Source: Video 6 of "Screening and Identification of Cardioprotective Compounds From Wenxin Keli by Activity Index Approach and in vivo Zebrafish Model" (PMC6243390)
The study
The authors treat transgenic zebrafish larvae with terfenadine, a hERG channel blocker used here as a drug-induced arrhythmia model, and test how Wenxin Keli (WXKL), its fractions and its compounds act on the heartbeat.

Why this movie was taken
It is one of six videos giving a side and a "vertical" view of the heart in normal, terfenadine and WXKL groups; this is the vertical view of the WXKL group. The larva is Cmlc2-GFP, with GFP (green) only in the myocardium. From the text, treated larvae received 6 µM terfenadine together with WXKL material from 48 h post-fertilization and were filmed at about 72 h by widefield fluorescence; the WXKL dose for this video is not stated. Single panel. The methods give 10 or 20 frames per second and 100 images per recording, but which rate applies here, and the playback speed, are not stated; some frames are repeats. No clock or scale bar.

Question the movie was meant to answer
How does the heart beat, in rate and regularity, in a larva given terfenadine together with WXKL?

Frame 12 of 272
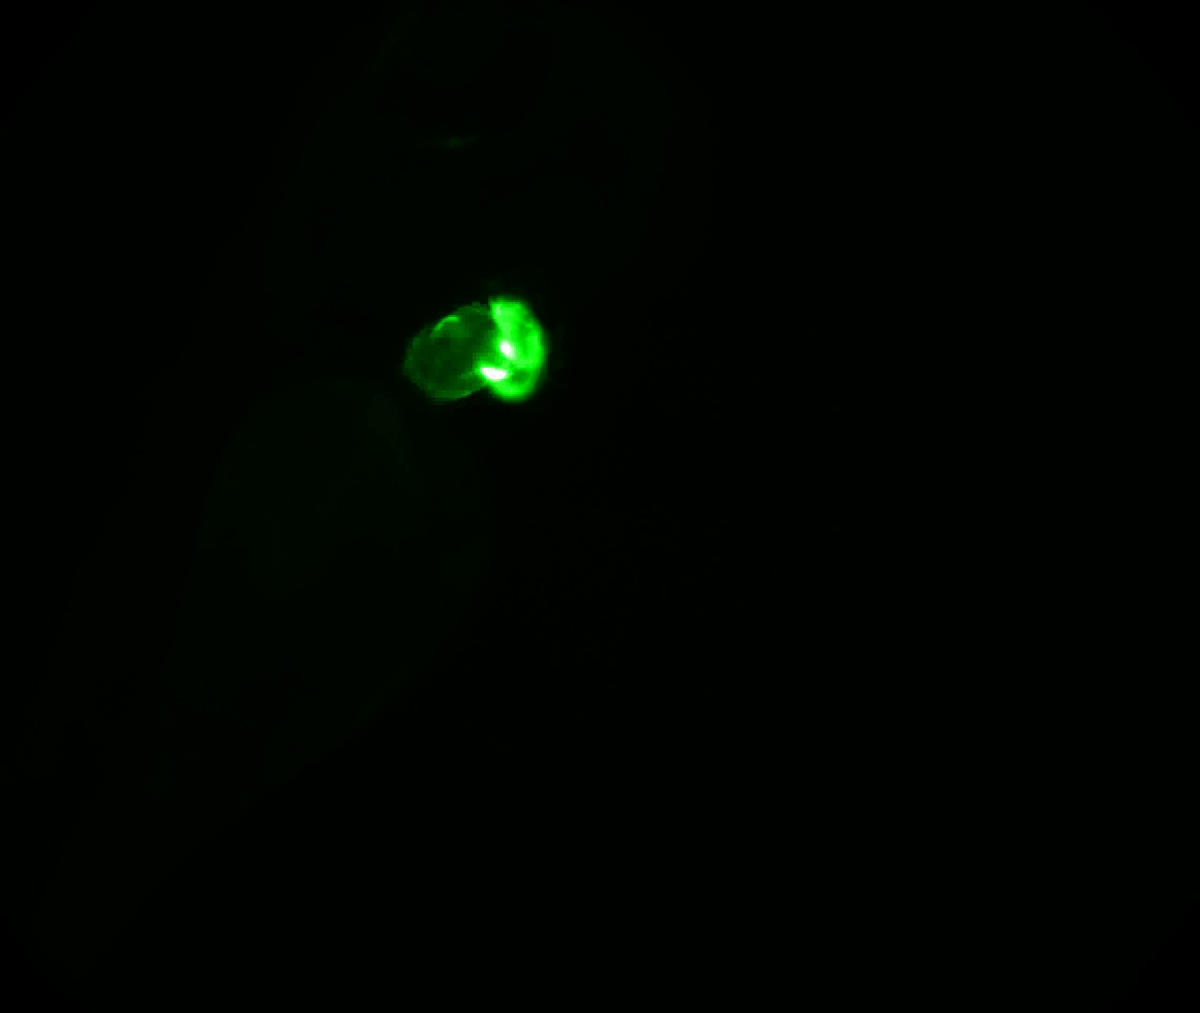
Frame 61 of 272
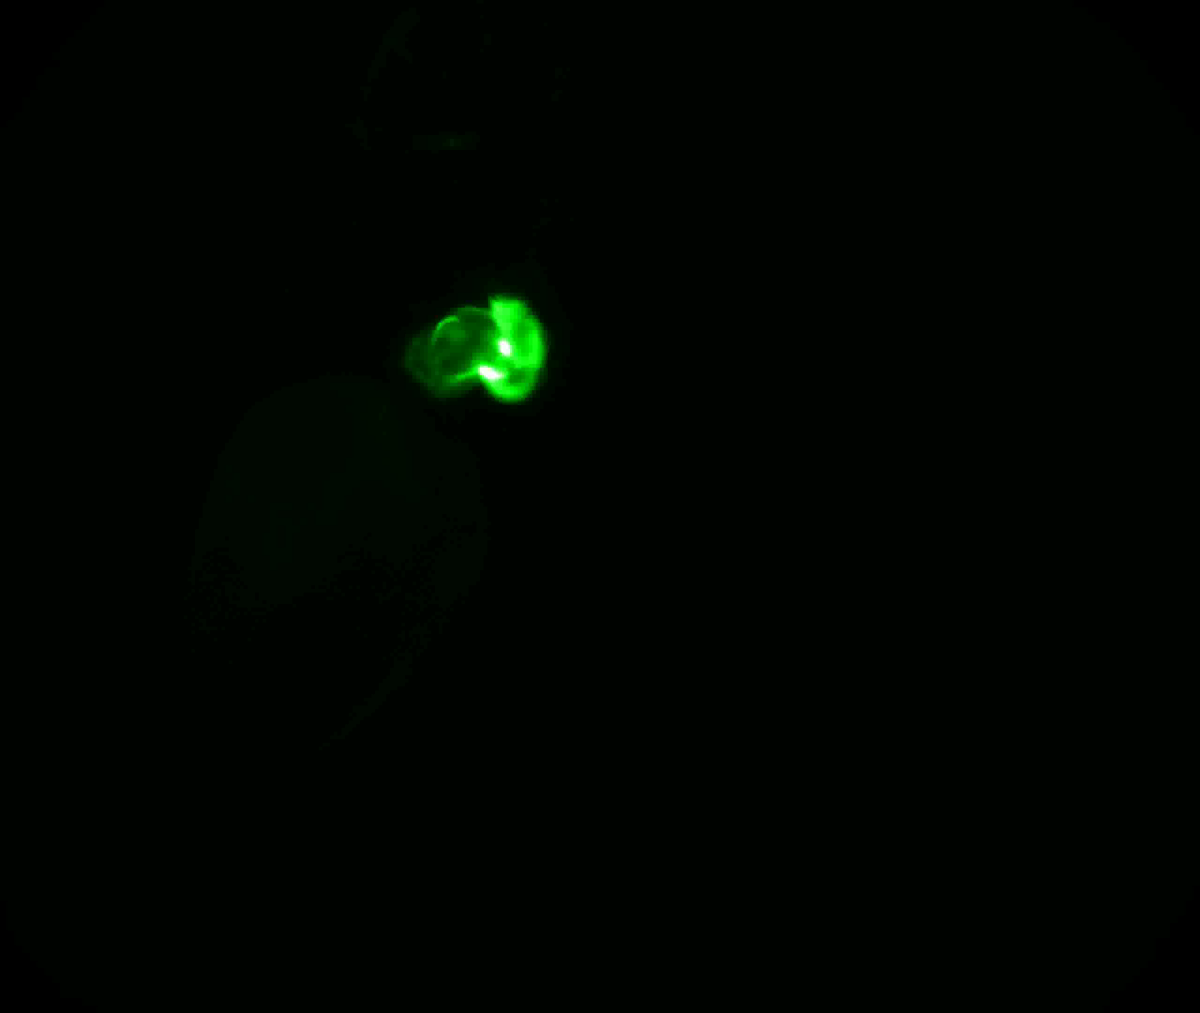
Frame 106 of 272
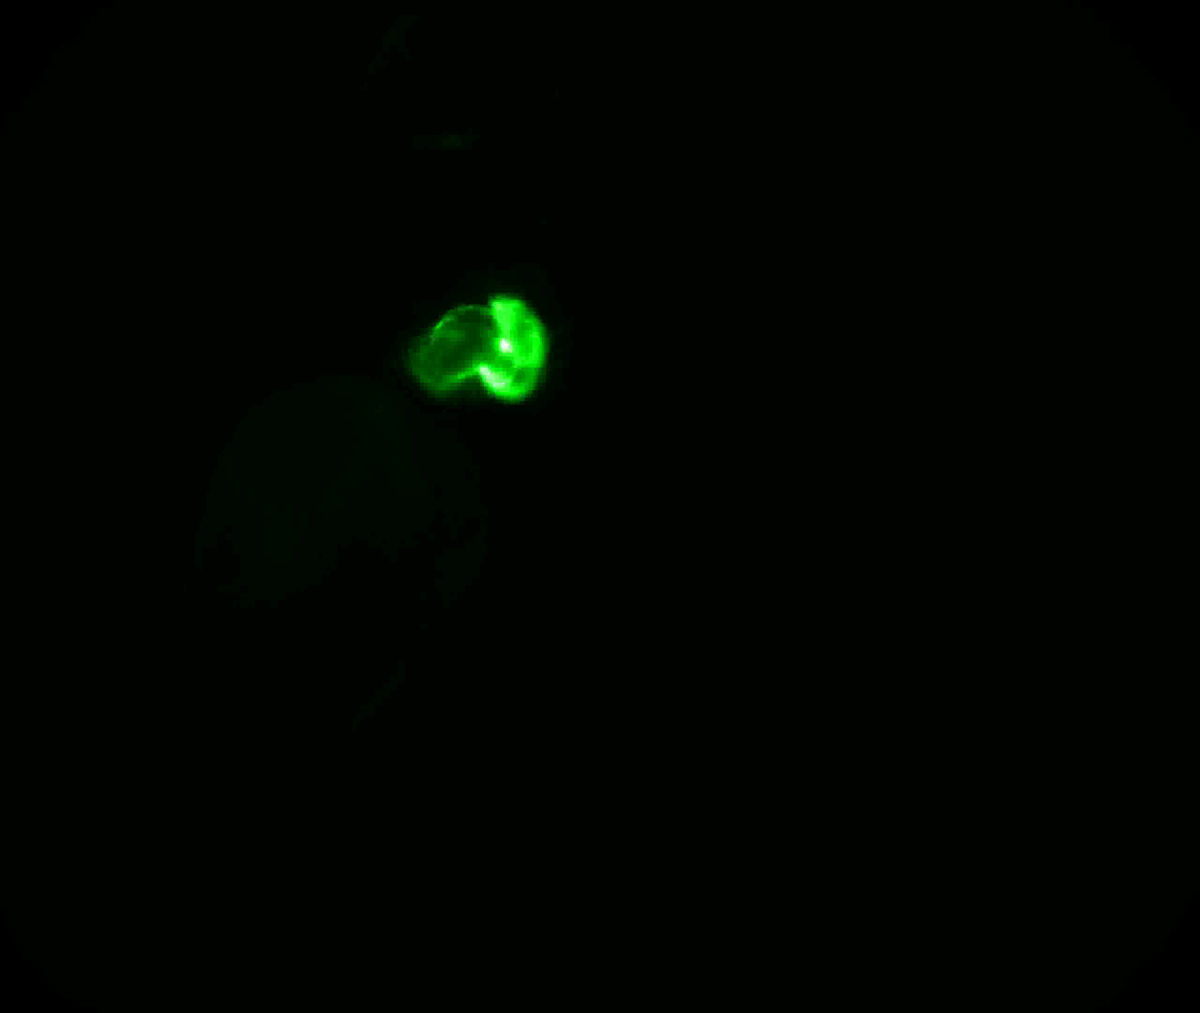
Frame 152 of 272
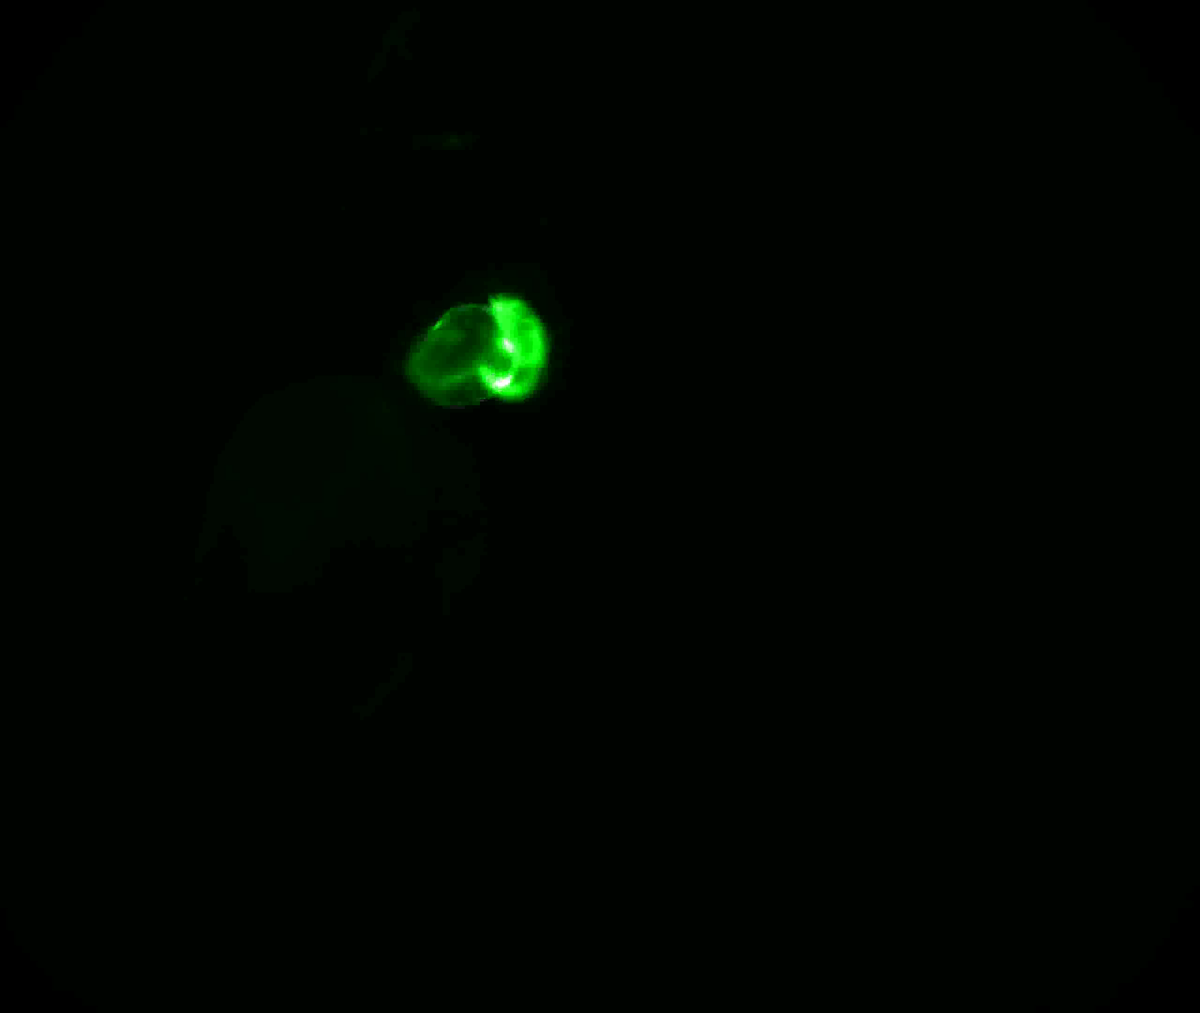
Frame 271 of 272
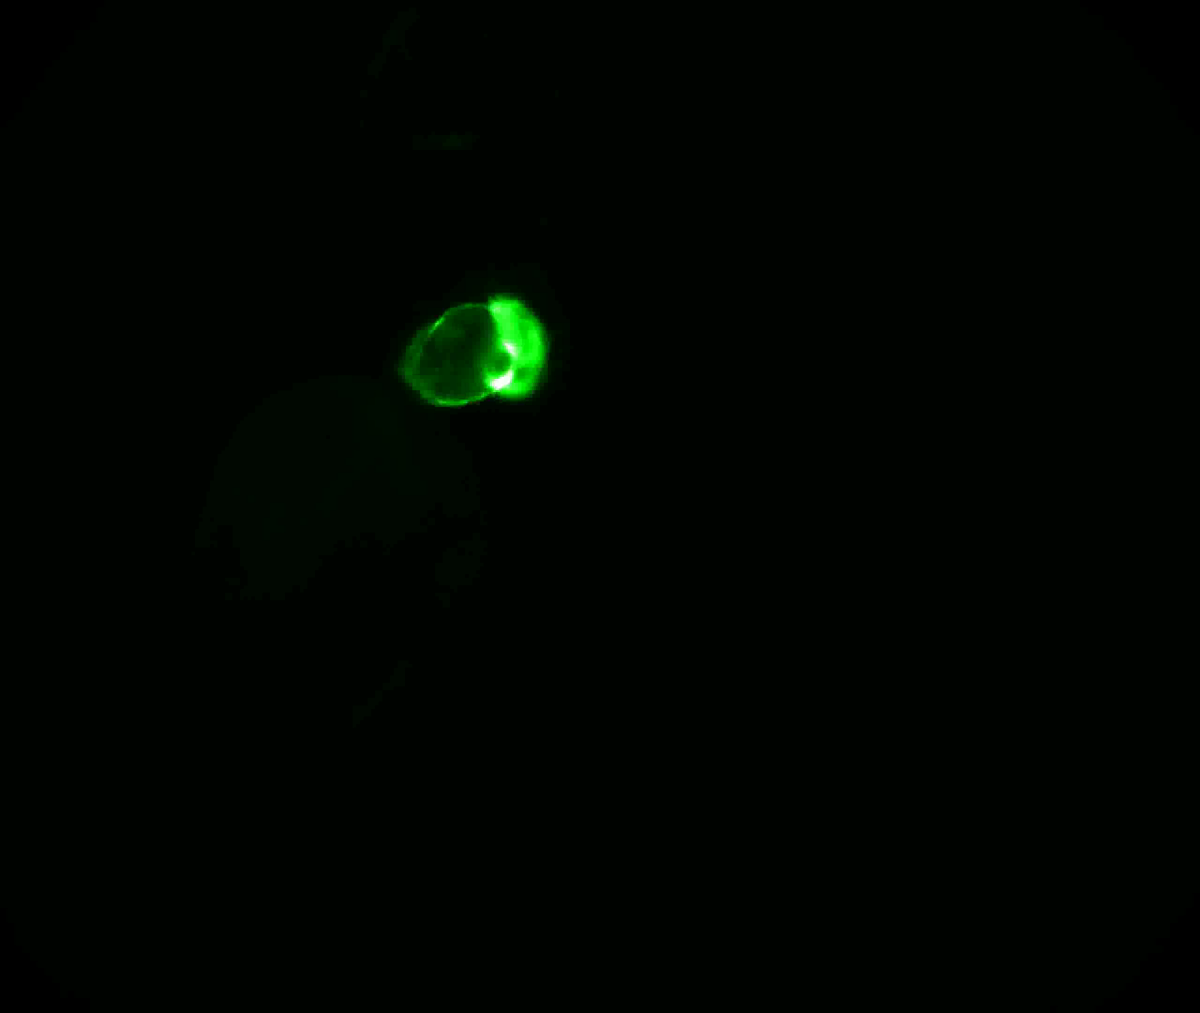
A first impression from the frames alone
The canal muscle closes up on atrial beats that the ventricle does not answer. Seen: the two canal masses come together and the notch between them fills in at frames 24 and 263, which belong to unanswered beats, about as fully as at frames 61, 85 and 132, which belong to answered beats. This weakens the earlier idea (note 4) that ventricular shortening packs them together. Inference: if the closure is active contraction of canal myocytes, excitation reaches the canal on every atrial beat and the block lies beyond it, in a ventricle still refractory, as hERG block would favour. If the atrium simply drags the masses, block within the canal remains possible.

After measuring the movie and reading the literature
Heart canal notch fills on skipped beats too
In one drug-treated zebrafish heart whose ventricle answers only every second atrial beat, the notch between the chambers filled in on all 12 skipped beats as well as all 11 answered ones, but on skipped beats the canal walls drew together less, and the ventricle was still contracted from its last beat.

A larva given terfenadine and WXKL shows a regular 2:1 heart: the atrium contracts every 4.34 distinct images, the ventricle every 8.66. The 100 distinct images fall at different phases, so I gated them into one cycle of 26 phases and asked what the two bright masses at the atrioventricular canal do on answered and unanswered atrial beats.

What could not be tested comes first: there is no calcium, voltage or optical section, so neither active canal contraction nor the electrical site of block is shown.

The first reader saw something real but joined two motions. The notch fills on 12 of 12 unanswered beats, beyond every diastolic image used, and on 11 of 11 answered beats. Along a line moving with the masses, brightness is 155 in diastole, 218 unanswered and 232 answered. The frames named are correctly assigned. But the masses do not come together as fully. Their distance is 25.8 px in ventricular systole, 28.8 on answered and 31.4 on unanswered beats, against 33.5 in diastole; in 11 of 11 unanswered beats it is wider than in the preceding systole. In the reader's favour, 8 of 8 unanswered peak images are still slightly closer than in diastole. Filling goes mainly with the atrium, packing mainly with the ventricle.

Does filling mean that canal muscle contracts? It cannot be told. The fill lags the atrial minimum on both beats in all 12 analysis variants, which argues against instantaneous dragging. Yet the masses move almost in step with the atrium, and lagged passive motion accounts for 87-93% of the fill. The ventricular edge also moves outward while the notch is bright, so brightness need not mean a shut lumen. Saturation, projection and blur limit all of this.

The ventricle itself says more about the block. Its edge is on the contracted side of its midpoint in 12 of 12 images of unanswered atrial systole, and already before that, with the atrium relaxed. Electrical refractoriness is inference, but PMC8533351 reported just this in terfenadine larvae: the ventricle "remained contracted" at the missing beat. Block partly in the canal is not excluded.

A 2:1-type rhythm recurs in Video 5 and is absent in normal Video 2; canal filling was not testable in four other movies, and Video 5 gave no support. The paper reports atrioventricular block in some terfenadine larvae and says WXKL stabilized rhythm; Figures 3 and 5 and the supplement show no canal motion. What is left as new is a small mechanical detail of a known drug-induced block, in one larva.

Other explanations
A. Passive drag by the atrium with a short delay, plus projection overlap, about 55%. For: both masses move almost with the atrium (lag 0-0.017 P); lagged atrium plus ventricle explain 87-93% of the fill. Against: not instantaneous (atrial area explains 30% at zero lag, 70% one bin later), and at similar area the unanswered notch is brighter while the atrium relaxes than while it contracts (213 v 176).
B. Active canal contraction after the atrium, about 40%. For: the lag on both beat kinds, in all 12 variants. Against: sub-image lag under blur (about 0.3-0.6 image; 26-56 ms if 10 frames/s, a rate inferred from Video 2 against the paper's control rate of about 180/min); the ventricular edge moves outward while the notch is still bright (phases 0.69-0.77), so a bright notch need not be a shut lumen; Video 5 gives no support.
C. Left-over ventricular packing. For: systolic level 191 v 155, and residual closeness of about 2 px on unanswered beats. Against: 11 of 11 unanswered peaks exceed their own systolic level. Partial contributor.
D. Artefact (fixed window, saturation, codec, repeats), about 5%. Against: measured between the moving masses, 12 of 12 beats.
E. Block within the canal with an excitable ventricle, about 25%. For: no electrical record excludes it. Against: ventricle mechanically contracted in 12 of 12 images. May be combined with slow canal conduction.

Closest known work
Nearest: PMC8533351 (opened by passage). Terfenadine larvae (10 µM, 24 h from 3 dpf): 2:1 AV block in 94%; "During the missing ventricular excitation, the ventricle remained contracted", read as refractoriness. Same: drug, rhythm, contracted ventricle at the skipped beat. Differs: no WXKL, no canal motion in the passages read. Left as new: only canal notch motion sorted by answered and skipped beats, in one larva.
PMC7844309 (opened by passage): review; terfenadine prolongs the action potential and gives 2:1 block in paced embryonic hearts.
PMC4161048 (opened by passage): slow voltage spread across the AV canal in hearts stilled with blebbistatin; no block.
PMC8558220 (opened by passage): canal location more active near the end of atrial contraction in Isl1-deficient hearts; fits sequential activation, not drug block.
PMC2773122 (opened by passage): AV canal flow and valve formation; no skipped-beat wall motion in the passages read.
PMC10969970, PMC7895799: listing openings only, not opened.

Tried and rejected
A fixed notch window was replaced by a line moving with the masses, since they slide about 10 px. A convex-deficit measure depended on threshold. A first grouping into 91 images merged real ones; replaced by 100. Regression did not separate drag from contraction. Video 5 oval brightness gave no support. Video 4 left-edge trace drifted with no clear ventricular beat. The lag was not tested beat by beat: too few images per beat.

